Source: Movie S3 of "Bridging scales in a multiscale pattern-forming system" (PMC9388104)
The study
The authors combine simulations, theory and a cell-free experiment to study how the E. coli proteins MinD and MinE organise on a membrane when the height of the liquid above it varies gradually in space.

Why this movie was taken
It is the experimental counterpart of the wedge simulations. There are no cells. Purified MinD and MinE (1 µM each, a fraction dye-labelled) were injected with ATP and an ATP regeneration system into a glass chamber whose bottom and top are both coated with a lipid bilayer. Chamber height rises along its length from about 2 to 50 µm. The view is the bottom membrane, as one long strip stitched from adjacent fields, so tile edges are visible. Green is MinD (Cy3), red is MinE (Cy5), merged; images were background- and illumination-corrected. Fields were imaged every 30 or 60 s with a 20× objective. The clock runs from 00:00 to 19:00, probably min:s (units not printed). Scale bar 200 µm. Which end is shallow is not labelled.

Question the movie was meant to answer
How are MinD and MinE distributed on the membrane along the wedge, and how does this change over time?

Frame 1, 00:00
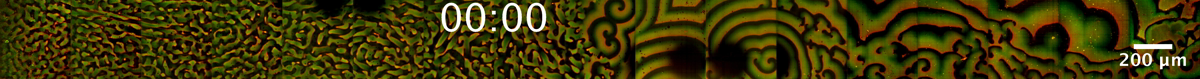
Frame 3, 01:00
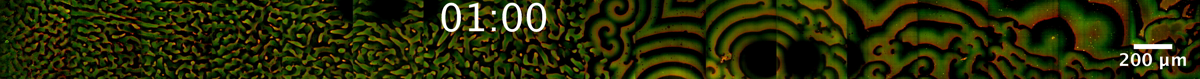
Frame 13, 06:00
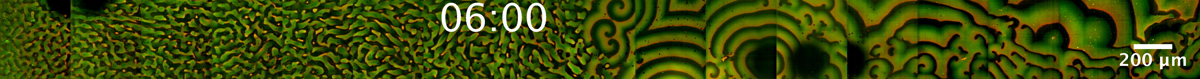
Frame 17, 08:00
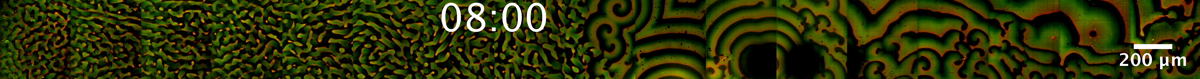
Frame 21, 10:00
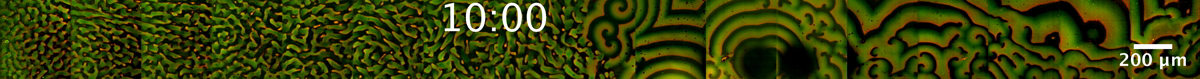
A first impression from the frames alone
The local period roughly halves across a narrow border although chamber height rises smoothly. Seen: labyrinth patches beside the border recur after about 6-7 min, while the first spirals beyond it recur after about 3.5-4 min, with the change confined to roughly 100-150 µm. Along the strip the period runs about 8, 6, 7, then 3.5-4, then about 7 min, so it does not vary monotonically. Known: in flat chambers, low heights give standing-wave chaos driven by lateral redistribution, and tall ones give travelling waves. Inference: the border may mark a switch in how MinD and MinE are recharged and returned, from lateral exchange to vertical bulk gradients or exchange with the facing membrane. A smooth height change would then select a different oscillation branch.

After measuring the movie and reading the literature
Protein wave rhythm jumps across one sharp border
In one slowly deepening chamber, bacterial Min proteins switch abruptly from pulsing about every 6.7 minutes to about every 3.5 minutes across a border a few tens of micrometres wide, although the depth there changes only by an estimated few per cent; why is untested.

What is untested comes first. There is one border in one chamber. Movie S4, the proper replicate, was unavailable; S5-S7 gave no clean repeat because they are undersampled, changing and tile-stepped. The facing membrane was not shown, nor were hysteresis or a one-membrane chamber. The cause is therefore inference.

What is seen is clear. Each image appears twice, leaving 80 images one minute apart; I used 73. Left of the border the labyrinth recurs at about 6.6-6.9 min; right of it the first spirals recur at 3.5-3.6 min. All 13 row bands show the step, 12 of them at 0.84-1.04 octaves, against a typical 0.04 elsewhere. Power moves from the slow to the fast band within roughly 30 um, less than a wavelength. Both proteins, both halves of the recording and direct pulse counting agree. Along the strip the period falls from 8.4 to 6.2 min, rises slightly, drops to 3.5 and returns to about 7.

The labyrinth is not a clean clock: beside the border 244 of 1853 intervals are 3-4 min, and 99 of 950 just beyond it are 5-8 min. Smaller steps of up to 0.54 octave occur elsewhere.

Artefacts are unlikely. The border is oblique and lies between tile edges. MinE lags MinD on both sides, so periods just above one minute have not folded into these. Sub-minute periods are implausible but not excluded.

The source reports the sharp pattern border near 10 um, and its Fig. 2C kymograph plots the faster stripes, but I found no stated period change. By eye, Fig. 2B implies a height change of a few per cent across the border.

The best guess is a switch from lateral exchange to exchange through vertical bulk gradients, as described for flat chambers with overlapping regimes (PMC8175580). The longer wavelength with shorter period fits. Exchange with the facing membrane is disfavoured: flat chambers were in phase at 10 um and antiphase mainly at 26-30 um. Another study found shorter periods under confinement, opposite to here, so height alone is no simple rule. Fast spirals entraining the right side remain a live rival.

What is left as new is a near-octave frequency step across one narrow interface; PMC8175580's timescale supplement, which I could not open, may hold part of it. Fast imaging of both membranes in repeated wedges would decide.

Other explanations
1. Same transport mechanism, different wave organisation: fast spiral sources entrain the right side while defect chaos at left runs slower. For: separate frequency domains inside the spiral region, about 3.3-3.4 against 3.6-3.9 min. Against: those internal steps are small. Not excluded by any test here. About 0.3.
2. Temporal aliasing. For: 60 s sampling only. Against: MinE lags MinD by 24-42 degrees along the whole strip, the physical order; folding from just below 1 cycle/min would reverse the sign. Kymographs move in small continuous steps. Folding from above 1 cycle/min keeps the sign; it is implausible but not excluded, since the tile-edge phase test was inconclusive. About 0.04.
3. Stitching, illumination or duplicated frames. Against: oblique border between tile edges, both channels, duplicates removed. About 0.01.
4. Period doubling or 2:1 lock. For: ratio 1.88-1.96, faint second harmonic at left. Against: labyrinth autocorrelation is negative at 3-4 min. About 0.05.
5. Local MinE:MinD ratio or membrane-quality step. Not measurable from display-scaled images. About 0.05.

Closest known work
Nearest: PMC8175580 (opened, large parts). Same: proteins, lipids, pattern sequence with height (2-57 um), lateral versus vertical modes, multistability. It also analysed periods (Supplementary Figs 10-11, not accessible to me), so period against height may already be tabulated. Left as new: two frequencies about 1.9-fold apart in contact across one narrow interface of a continuous height gradient.
PMC5217063 (opened by passages): 2.4 um closed chambers, period about 8 times shorter than unconfined. Same: confinement changes period. Differs: no internal border, and the trend is opposite to the slower shallow side here, which speaks against a simple height rule.
PMC8155659 (opened by passages): mutant MinD standing waves that switch with travelling waves. Differs: no height variation or frequency border in passages read.
PMC9177070 (not opened, abstract opening only): travelling/standing selection in artificial cells, set by MinD binding balance.

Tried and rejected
Tile-edge phase continuity against fast aliasing: inconclusive, adjacent columns poorly coherent. Simulation S8 periods: peaks of 12-16 s at an assumed 6 s per kept frame, at the sampling limit. S1 decoded, not analysed. S6 shows about 2.3 to 4.2 min at x=600, but straight like a tile edge with the fast side near Nyquist; not counted. Exact period doubling: no 3-4 min peak in labyrinth autocorrelation, though 7-13% of counted intervals are that short.

